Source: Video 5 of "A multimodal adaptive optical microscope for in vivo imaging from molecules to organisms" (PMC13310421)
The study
The authors built MOSAIC, one microscope that switches between many imaging modes, including light-sheet, super-resolution, two-photon and label-free imaging, and tested it on samples from cultured cells to live animals.

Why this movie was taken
It demonstrates targeted light stimulation combined with label-free imaging. Live hTERT-RPE1 cells (human retinal pigment epithelial line) transiently express PA-Rac1-mCherry, a photoactivatable form of the small GTPase Rac1. A 445 nm laser is raster-scanned through the inverted objective over a chosen region for 30 s per frame, interleaved with oblique illumination imaging. Grey is the label-free oblique illumination image; cyan is PA-Rac1-mCherry, imaged with a 560 nm confocal laser. It opens with a title card; the last frame is a single overlaid view. On-screen text shows which light sources are on and the photoactivation pattern number ("#2" in the last frame). A clock is printed (593:00 in the last frame), but its units are not stated. No scale is given.

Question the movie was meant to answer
What, if anything, changes in the cells when Rac1 is photoactivated in selected regions, and where?

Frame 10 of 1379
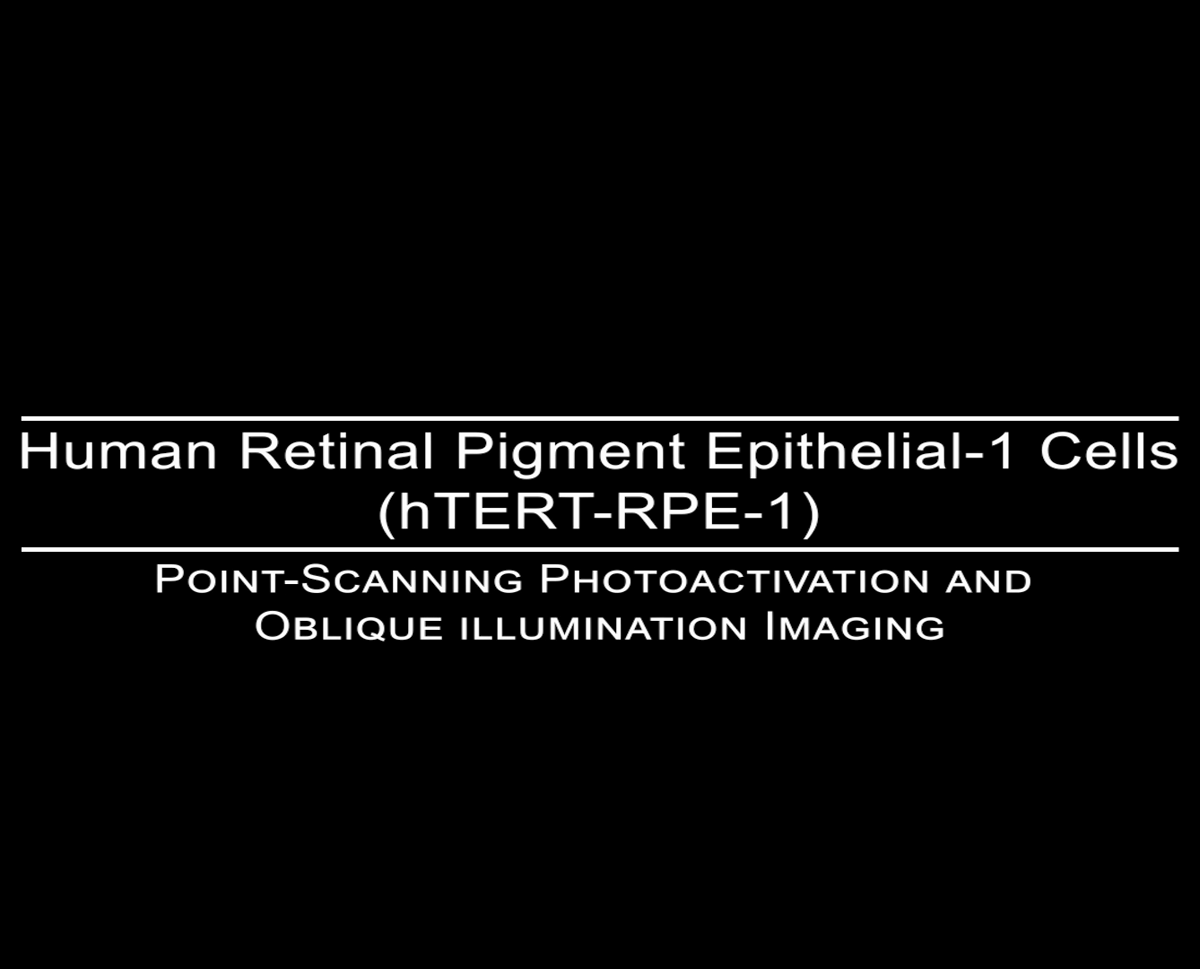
HTERT-RPE1 cells are immortalised human retinal pigment epithelial cells that spread flat on the substrate and crawl when they have room. Their edges are shaped by Rho-family GTPases. In its GTP-bound form, Rac1 engages the WAVE complex, which turns on Arp2/3; the resulting branched actin pushes the membrane outward as a lamellipodium, often with ruffles. Contractility driven by RhoA pulls other parts of the edge back, so where Rac1 is active helps decide which side becomes the front.

PA-Rac1 puts that choice under optical control. In the published design, a plant LOV2 domain blocks Rac1 from its effectors in the dark; blue light unfolds the LOV2 Jα helix and lifts the block, which returns within about a minute or so once the light stops. Repeated 445 nm scanning should therefore keep a pool of Rac1 active near the chosen region, though diffusion will blur its limits. mCherry shows which cells carry the construct, not where it is active. Because expression is transient, non-expressing neighbours could serve as controls for the light itself.

The cells have not appeared yet: this title card only names the line and the method, so their resting shape and motility remain to be seen.

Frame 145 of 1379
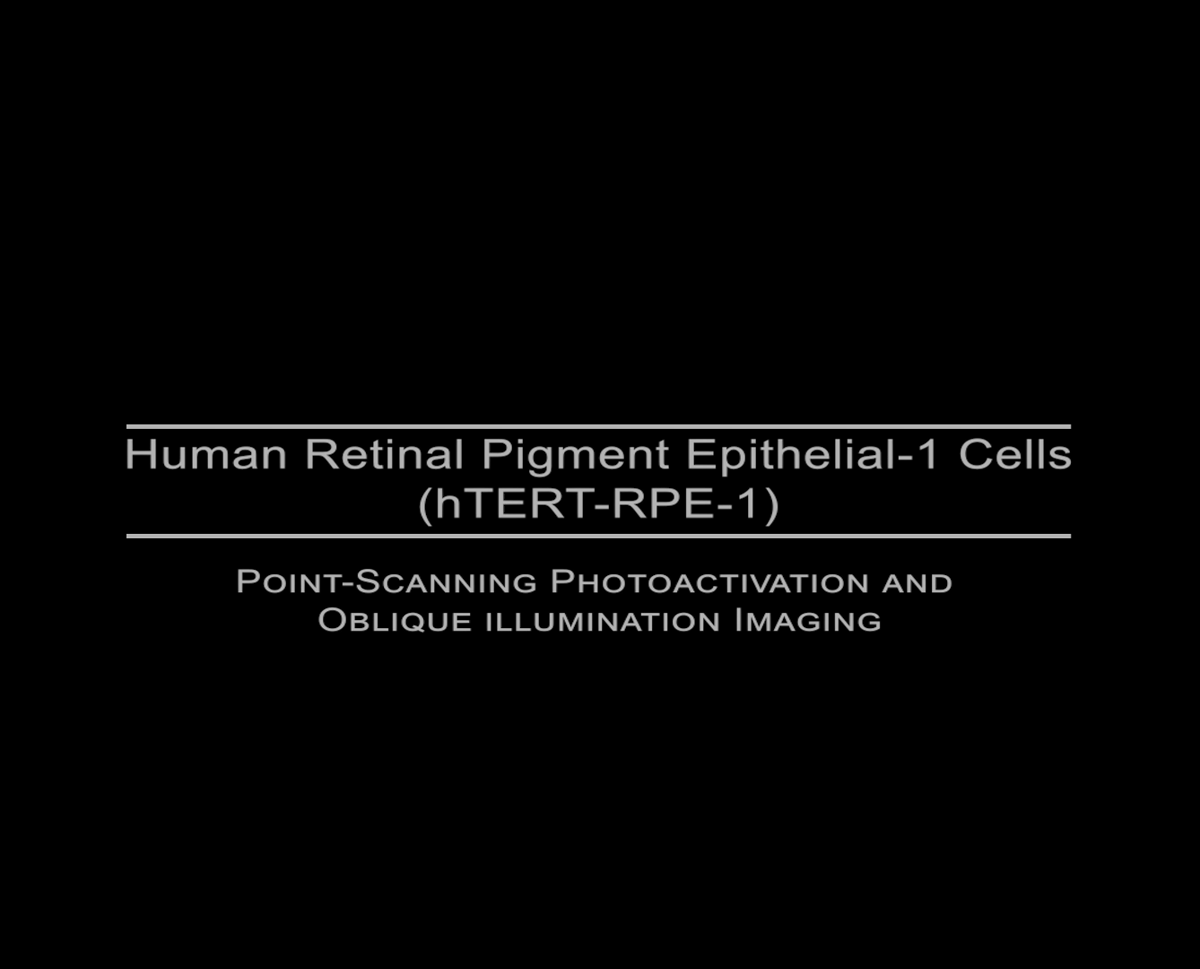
The cells have still not been shown: the title card is only fading out, so this interval says nothing about Rac1, the cell edges or their motility.

When the cells do appear, their behaviour before the 445 nm scan will matter most. RPE1 cells in culture extend and withdraw lamellipodia spontaneously, driven by their own Rac1, so a single protrusion inside the target would be weak evidence. A convincing response would be an edge that begins advancing or ruffling soon after scanning starts, in a cell carrying PA-Rac1-mCherry and near the chosen region, while its other edges and any non-expressing neighbours carry on as before. Moving the pattern would be a stronger test still: if Rac1 activity is steering the cell, protrusion should shift to the new site and the old front should slow or retract.

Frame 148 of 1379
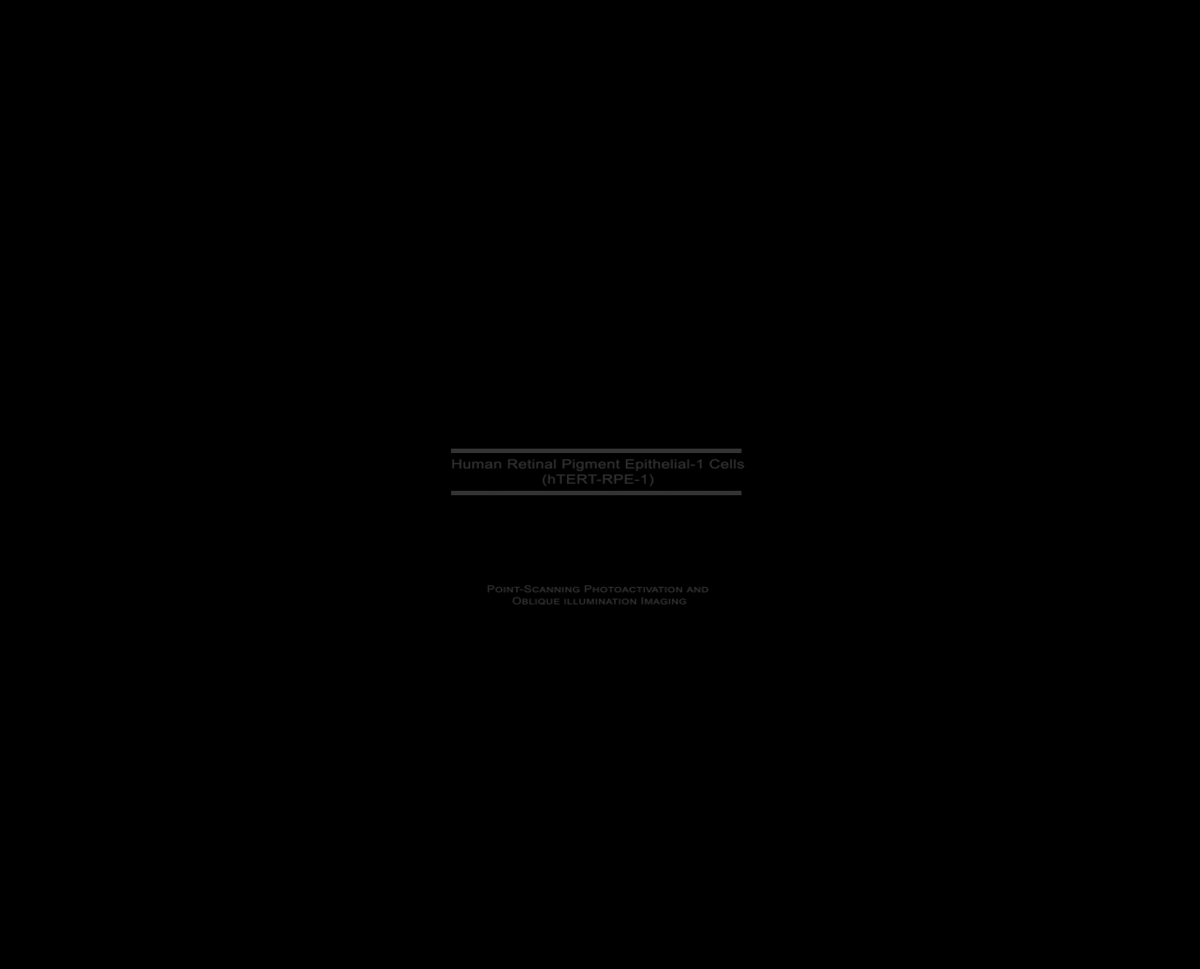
The RPE1 cells are still out of view: the title card shrinks and fades to almost nothing, so there is still no evidence about resting shape, PA-Rac1 expression or motility.

One point will matter when the cells appear. Oblique illumination draws its contrast from gradients in optical thickness, so a Rac1-driven ruffle, where membrane folds upward, should stand out sharply, while a flat lamellipodium, typically only a few hundred nanometres thick in cultured cells, may be faint. Weak contrast at an edge would therefore not by itself mean that Rac1 had failed to drive protrusion there.

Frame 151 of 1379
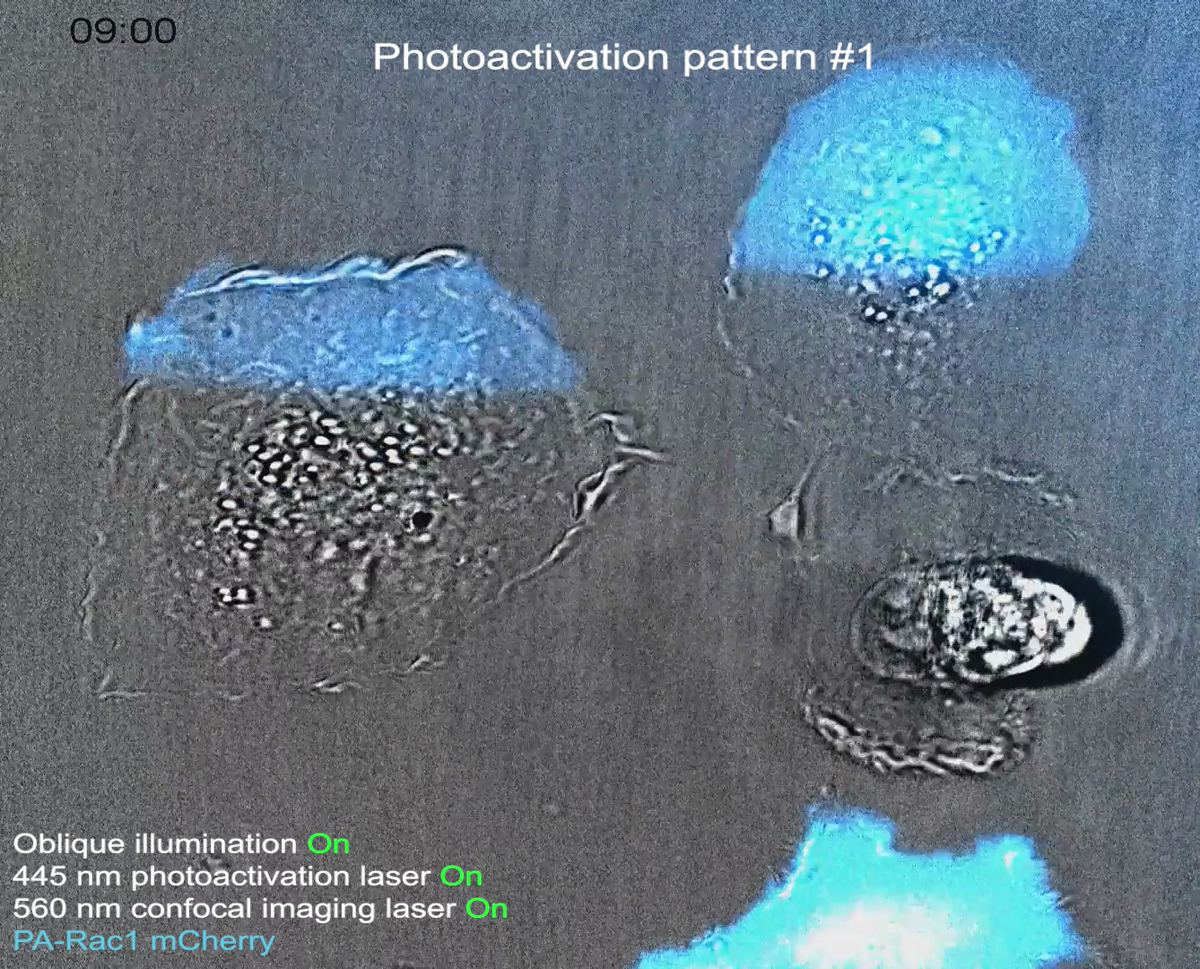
The RPE1 cells come into view already under stimulation, with the 445 nm laser on for pattern #1. Their mCherry ends in a straight line across two cell bodies, continuing through granule-rich cytoplasm with no membrane there. This most likely marks the limit of the scanned area rather than Rac1 localisation, so both cells probably carry PA-Rac1 throughout. A cell without signal may therefore simply be unscanned, which weakens my earlier idea of using unlabelled neighbours as controls.

Expression differs widely: the lowermost cell is far brighter than the left-hand one, so the same light should release different amounts of active Rac1.

The left cell has a sharp, wavy fold along its targeted edge, consistent with an actin-driven ruffle. However, folds also line its untargeted right flank and the lower margin of the unlabelled cell with the thick, refractile body. Without a view before stimulation, the targeted ruffle cannot yet be attributed to photoactivation.

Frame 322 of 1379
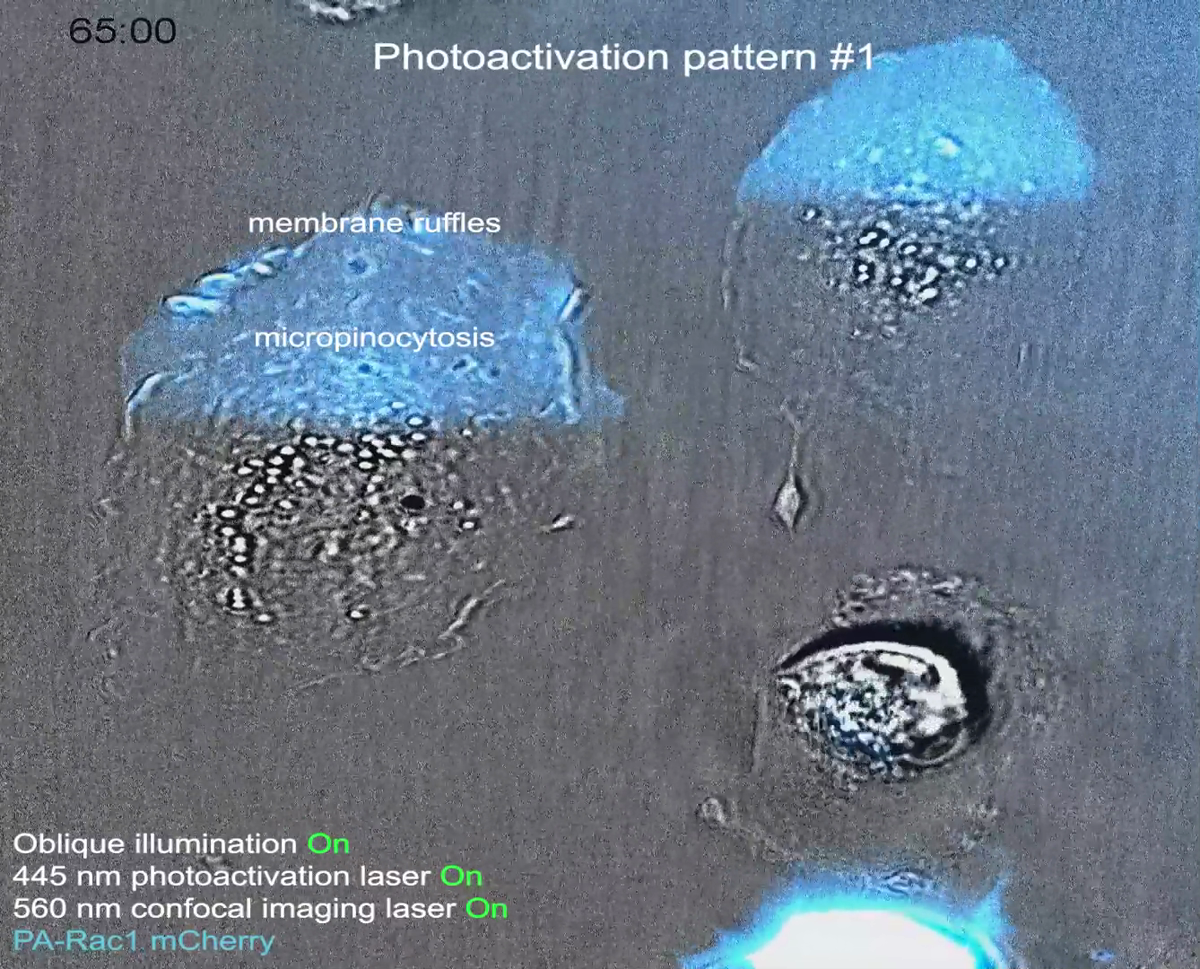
The left cell is turning its targeted side into a leading edge: that edge advances from a shallow front at 09:00 to a dome by 65:00, ruffling throughout. Meanwhile the large folds on its untargeted right flank shrink and its lower margin draws in slightly. This strengthens the case for local Rac1-driven Arp2/3 actin assembly, though a pre-stimulation baseline is still missing.

Round, mCherry-excluding vacuoles dot the lit cytoplasm. They fit fluid engulfed by collapsing ruffles, that is macropinocytosis (labelled "micropinocytosis"), although a few were there already. A cluster behind the front at 42:30 gives way to one large vacuole at 45:30, and by 57:30 a similar one lies near the granules, as if the vacuoles fuse and move inward.

The upper right cell advances only slightly despite its stronger signal, so construct level alone does not set the response. In both cells the mCherry limit shifts across stationary granules by 23:00, supporting a scan boundary.

The refractile cell's lamella swings from its lower margin through the left to the top by about 42:00, then reverses, passing back through the left and bottom to the right by about 62:00, probably spontaneously. Faint mCherry inside it makes it an imperfect control. The brightest cell leaves view, then reappears as a blurred dome, perhaps rounded.

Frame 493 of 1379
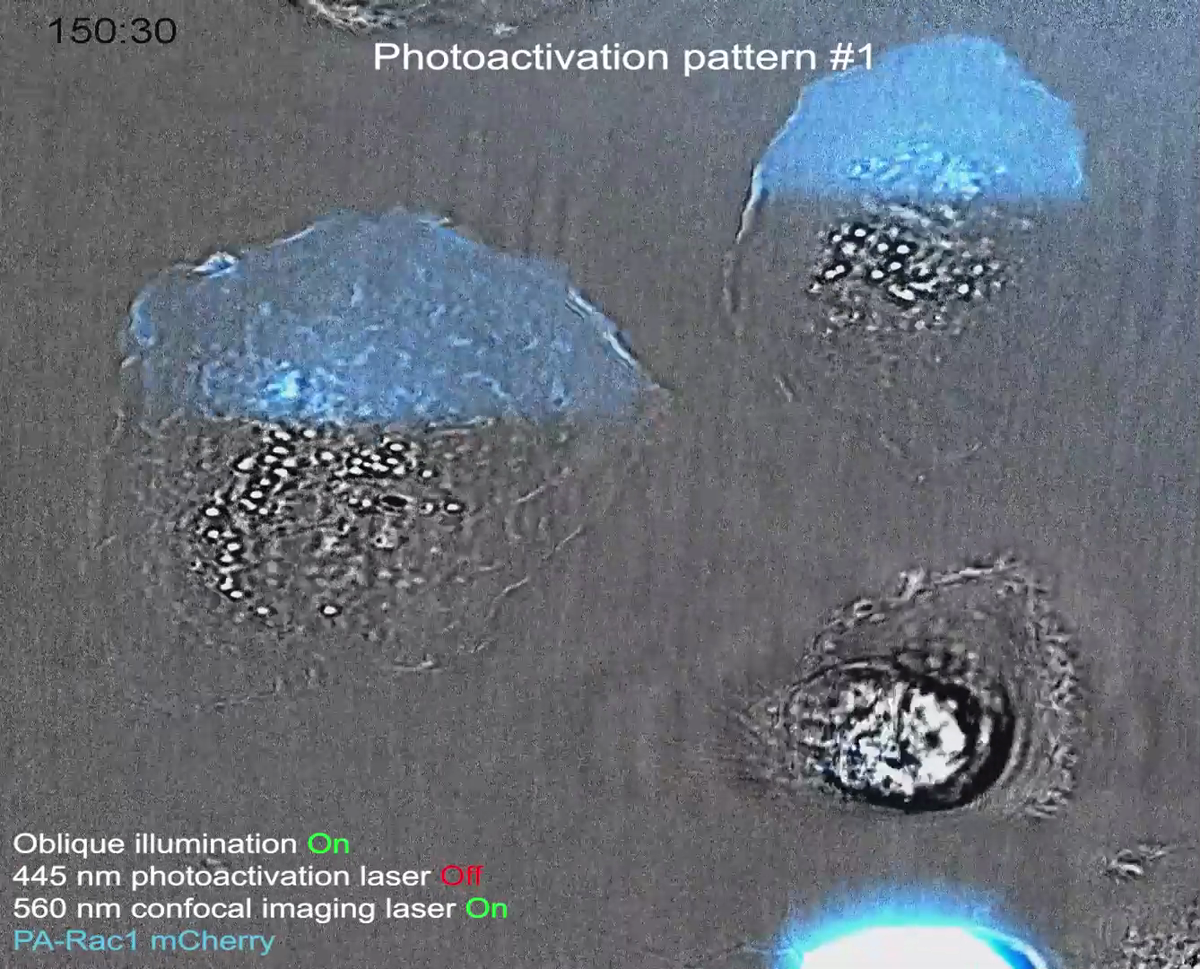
The left cell ruffles less along its targeted edge once the 445 nm light goes off at about 101:00, but keeps its shape. Thick folds still cross that edge at 98:00 and are thin by 101:00. They had already been weakening in the light, however: strong fold contrast there fell by about two fifths from the first half hour to the last ten lit minutes, then by about half again in the dark. Closure of PA-Rac1 therefore probably ended a response that was already waning. In PC-3 cells, extensions and ruffles both recede promptly when the light stops (PMC4029798); here the dome stays, so adhesions and remaining actin, perhaps with endogenous Rac1, probably hold it. The upper right cell changes little.

Vacuole number does not simply follow the light. Most dark vacuoles are gone by about 90:00, before switch-off, and a new one sits near the right corner from about 138:30 to 149:00, in the dark.

The refractile cell's lamella keeps circling its body, reaching the right side at about 62:00, 96:00 and 144:00 (successive movie frames are 30 s apart on the clock, fitting minutes). This continues through switch-off, so it looks like an internal cycle independent of the light.

The straight mCherry limit persists without 445 nm, confirming that it marks the 560 nm scan, not active Rac1.

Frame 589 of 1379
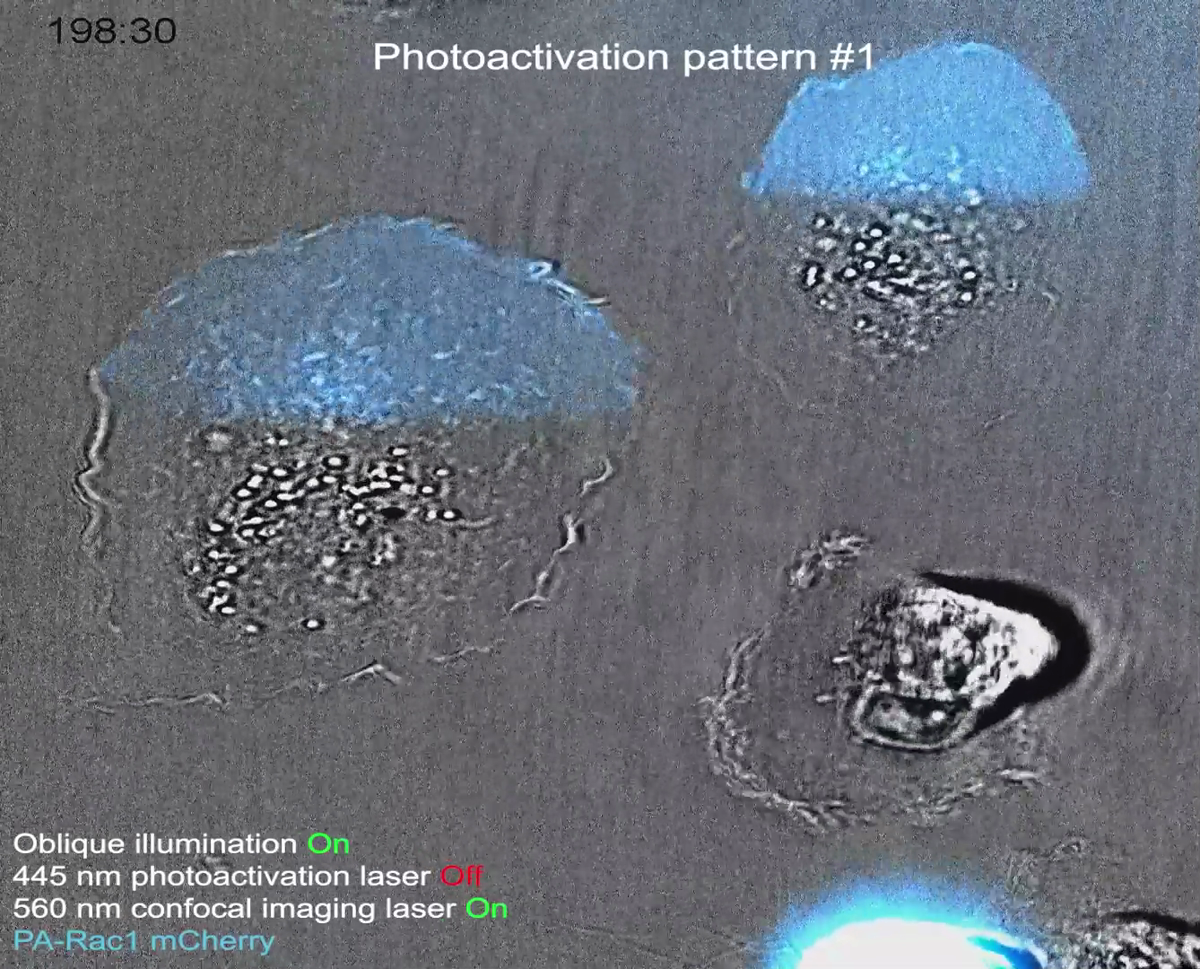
With the 445 nm laser still off, the left cell is losing its light-imposed front and ruffling more evenly around its edge. Folds recur along its left flank, as they did earlier in the dark, ridge the lower margin repeatedly from about 159:30, and are strong on the right flank by 191:00, while the formerly targeted edge keeps its domed outline with only small folds. Probably, with PA-Rac1 closed, endogenous Rac1 is activating Arp2/3 wherever it can, and the untargeted edges are no longer outcompeted for actin or membrane. The left flank edges outward only modestly, so most of this is ruffling rather than travel. The upper right cell stays in place.

The refractile cell's lamella circles from right through top and left to bottom, recurring after about 32 minutes (167:00 and 198:30), close to the shorter of the earlier laps. Its thick body shifts to the opposite side. In other cells, such waves arise when actin activation is followed by delayed inhibition, which could explain this one.

